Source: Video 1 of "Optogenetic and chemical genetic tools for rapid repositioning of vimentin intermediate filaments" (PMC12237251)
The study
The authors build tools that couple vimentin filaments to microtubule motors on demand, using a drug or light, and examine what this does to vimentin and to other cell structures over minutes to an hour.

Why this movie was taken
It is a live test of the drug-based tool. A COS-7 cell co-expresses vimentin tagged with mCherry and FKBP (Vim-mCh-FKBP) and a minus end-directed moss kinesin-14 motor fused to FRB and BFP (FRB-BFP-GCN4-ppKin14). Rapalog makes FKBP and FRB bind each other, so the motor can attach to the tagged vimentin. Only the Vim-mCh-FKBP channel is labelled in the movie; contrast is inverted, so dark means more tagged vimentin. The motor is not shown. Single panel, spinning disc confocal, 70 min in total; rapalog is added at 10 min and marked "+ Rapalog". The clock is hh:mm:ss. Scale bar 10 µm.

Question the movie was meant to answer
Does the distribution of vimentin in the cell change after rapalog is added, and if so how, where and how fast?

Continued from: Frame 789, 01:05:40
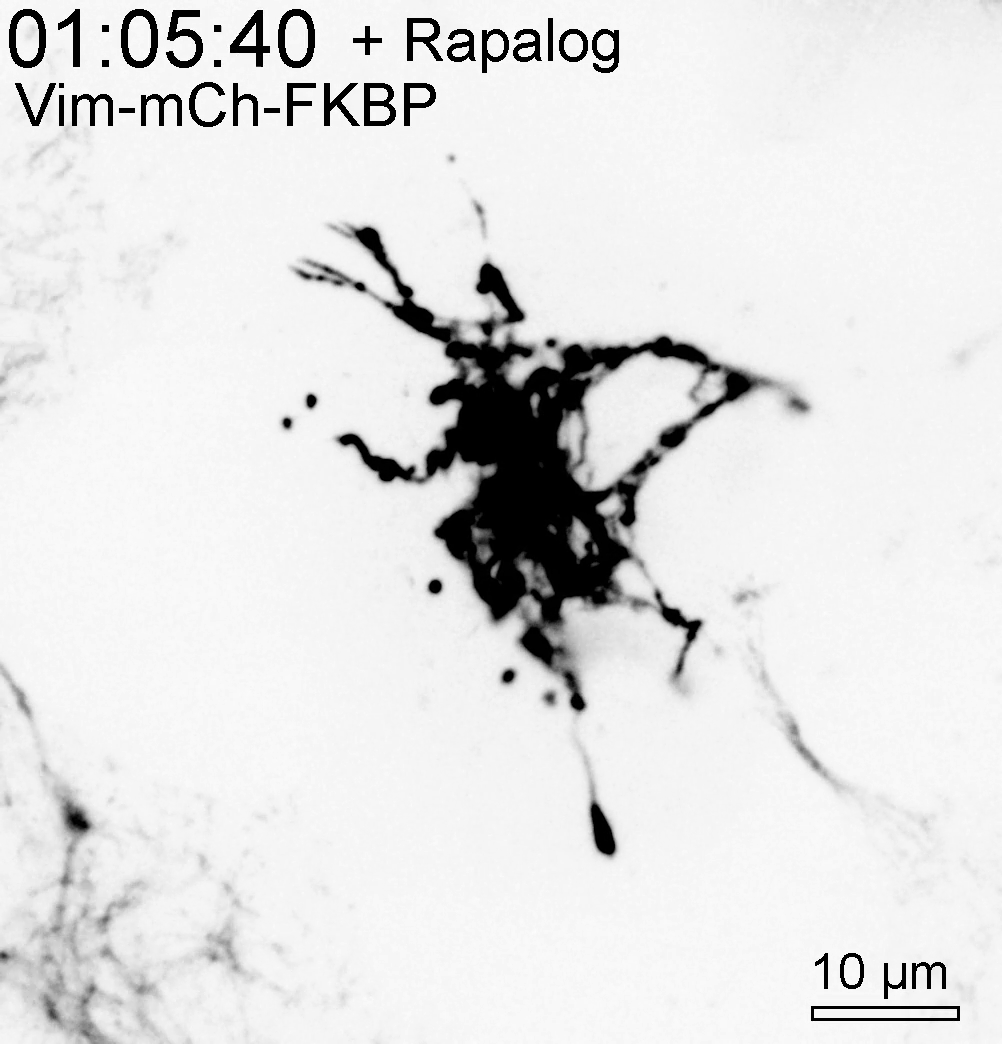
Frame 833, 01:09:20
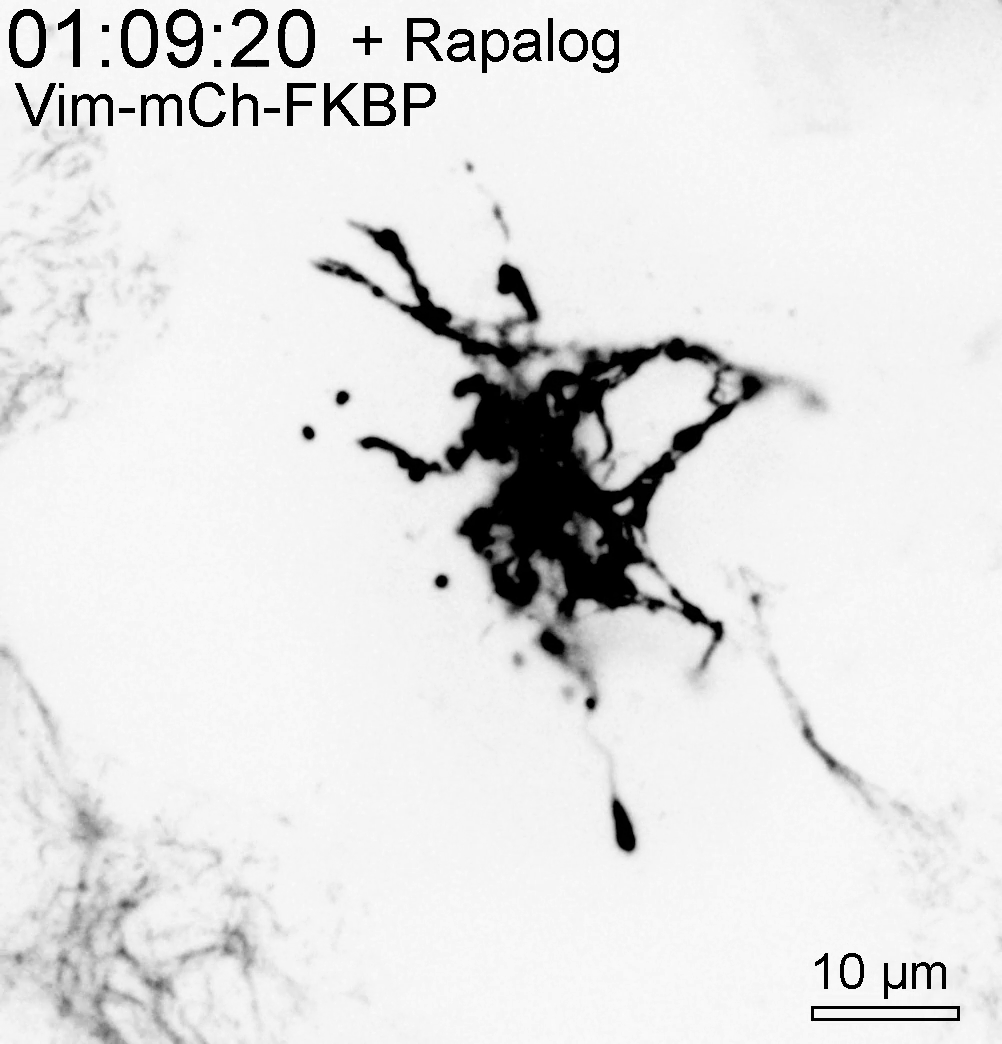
The collapse holds an hour after rapalog, so recruited kinesin-14 is now mainly maintaining the clustered vimentin. After about 1.3 µm of shared drift is removed, the right arm, upper clumps and lower-right strand barely move, and the bulb advances under 0.5 µm. The hub's upper part looks looser, but mostly in the last minute, as fine filaments sharpen in neighbouring cells. A focus change therefore explains it better than disassembly.

Free pieces still move by only about 1 µm: one left knot goes hubward while the knot below the rod moves away, again fitting mixed microtubule polarity or competing motors. The splayed upper-left filaments draw closely together toward a single strand, probably by lateral bundling.

Overall, in this one cell, vimentin below the hub aligned and began moving inward within 2.5 min of rapalog. Coverage of the outermost zone, 20-25 µm from the hub, halved in about 4.5 min and fell to a quarter in about 7 min; the next 5 µm inward halved in about 8 min and took about 14 min to fall to a quarter. Anchored strands and stray knots remain. Neighbours stay extended, but without knowing their motor levels they are not a full control.

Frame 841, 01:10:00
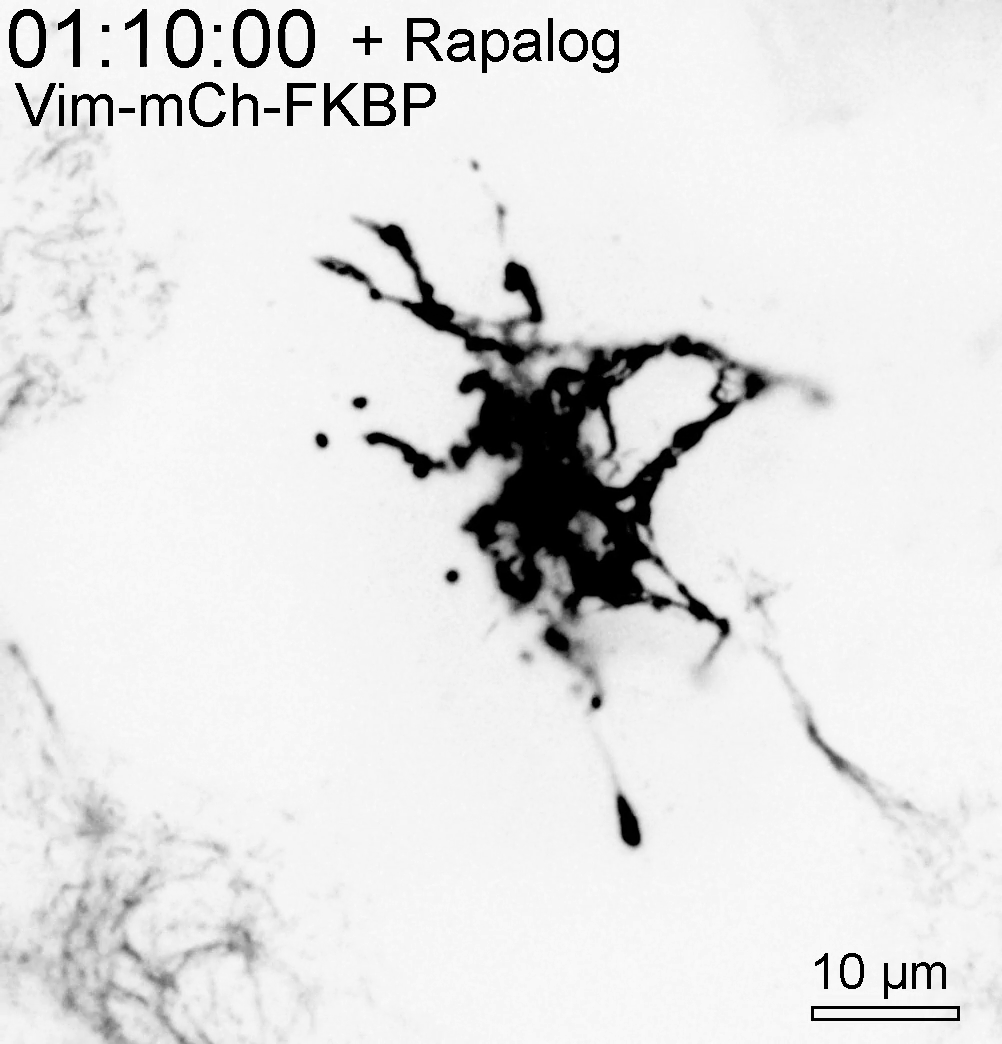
Kinesin-14 probably still drives loose vimentin an hour after rapalog, while the collapsed network itself does not change. After about 0.4 µm of shared drift is removed, the hub, right arm, upper clumps, lower-right strand and bulb stay put, but the two free knots beyond the left rod each travel about 1 µm in 40 s. That is roughly 25 nm/s, similar to the first transport after rapalog, so attached bundles probably stall through anchoring or crowding rather than motor loss.

The upper knot heads toward the hub, while the lower one moves inward more obliquely, again fitting microtubules that are not perfectly radial. The knot below the rod, which had just been moving away, now comes about 0.4 µm hubward. This small reversal fits track switching or competing motors, but does not distinguish them. Neighbouring networks remain extended, so vimentin's clustering is still confined to this cell.

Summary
Vimentin filaments lack polarity, so bound motors take their direction from microtubules. Rapalog should couple FRB-tagged kinesin-14 to Vim-mCh-FKBP and so tip the balance from outward transport and anchoring toward inward pulling. From 00:00 to 10:00 the network remodelled but stayed extended, with at most a slow inward creep of single pieces (about 4 nm/s). By 12:30 filaments below the hub had aligned and the largest aggregate there was already moving inward; by 14:00 the margin was withdrawing, with that aggregate moving at about 25 nm/s. From about 15:00 the mesh separated into knots and coarse strands. By 19:10 nearly nine-tenths of the outermost mesh had cleared and some attached pieces had slowed, probably through anchoring or crowding. Slower gathering continued to about 48:00; afterwards, strands mainly bundled, bent and rerouted. At 01:10:00 vimentin remained clustered, with anchored strands around a clear area and a few free knots still moving at about 25 nm/s. Active motors are therefore likely, but maintenance by motors was not separated from entanglement.

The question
Yes: after rapalog, vimentin moves from an extended network into a central cluster. The movie answers what, where and how fast clearly for this cell. Frames at 00:00:00 and 00:10:30 show the extended state, 00:12:30 local alignment and the first inward movement, 00:14:00 margin withdrawal, 00:19:10 extensive clearance, and 00:48:00 and 01:10:00 persistent clustering. Coverage 20-25 µm from the hub halves about 4.5 min after rapalog and falls to a quarter by about 7 min; the next 5 µm inward halves by about 8 min. All sectors respond, but unevenly. The hub is saturated and changes with focus, so peripheral loss is the safer measure.

The cause is only partly answered. The 10 min baseline and timing support drug-induced transport, but motor and microtubules are unseen. The left and lower-left neighbours stay extended, though their motor levels are unknown. The upper-right neighbour largely leaves view, so my "neighbours stay extended" does not cover it. In the study's companion movie, the same drug with a plus end-directed kinesin instead scatters vimentin as knots through the periphery while the centre loses signal late on, so the inward direction here fits the recruited motor rather than rapalog itself.

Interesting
1. Vimentin breaks into knots that move sideways and sometimes outward. I am confident of the movement, less so of its cause: mixed microtubule polarity or competing kinesin-1 and dynein. Knots also form in the companion movie with the plus-end motor, so breaking up is probably a general result of forced pulling. Image microtubules with plus-end comets, then inhibit each endogenous motor. Photobleaching and electron microscopy could show whether knots are severed, coiled or merged filaments.

2. Some strands resist for an hour, framing a clear area, while free knots still move. Local anchoring, perhaps through plectin, or a physical obstacle could explain this; I am moderately confident that attachment matters, although the attached clumps above the hub still drew in. Deplete plectin, cut strands by laser and look for recoil, and label nucleus and vacuoles.

3. The bulb's vimentin moves roughly 12-14 µm closer to the hub, under 1 µm of it before the drug, and fastest about 9-13 min after rapalog; it kept coming even while its process buckled. Process retraction or local motors seem more likely than hub tension alone, but confidence is low. Add a membrane marker, image the motor, and compare with a motor-dead construct or myosin inhibition.

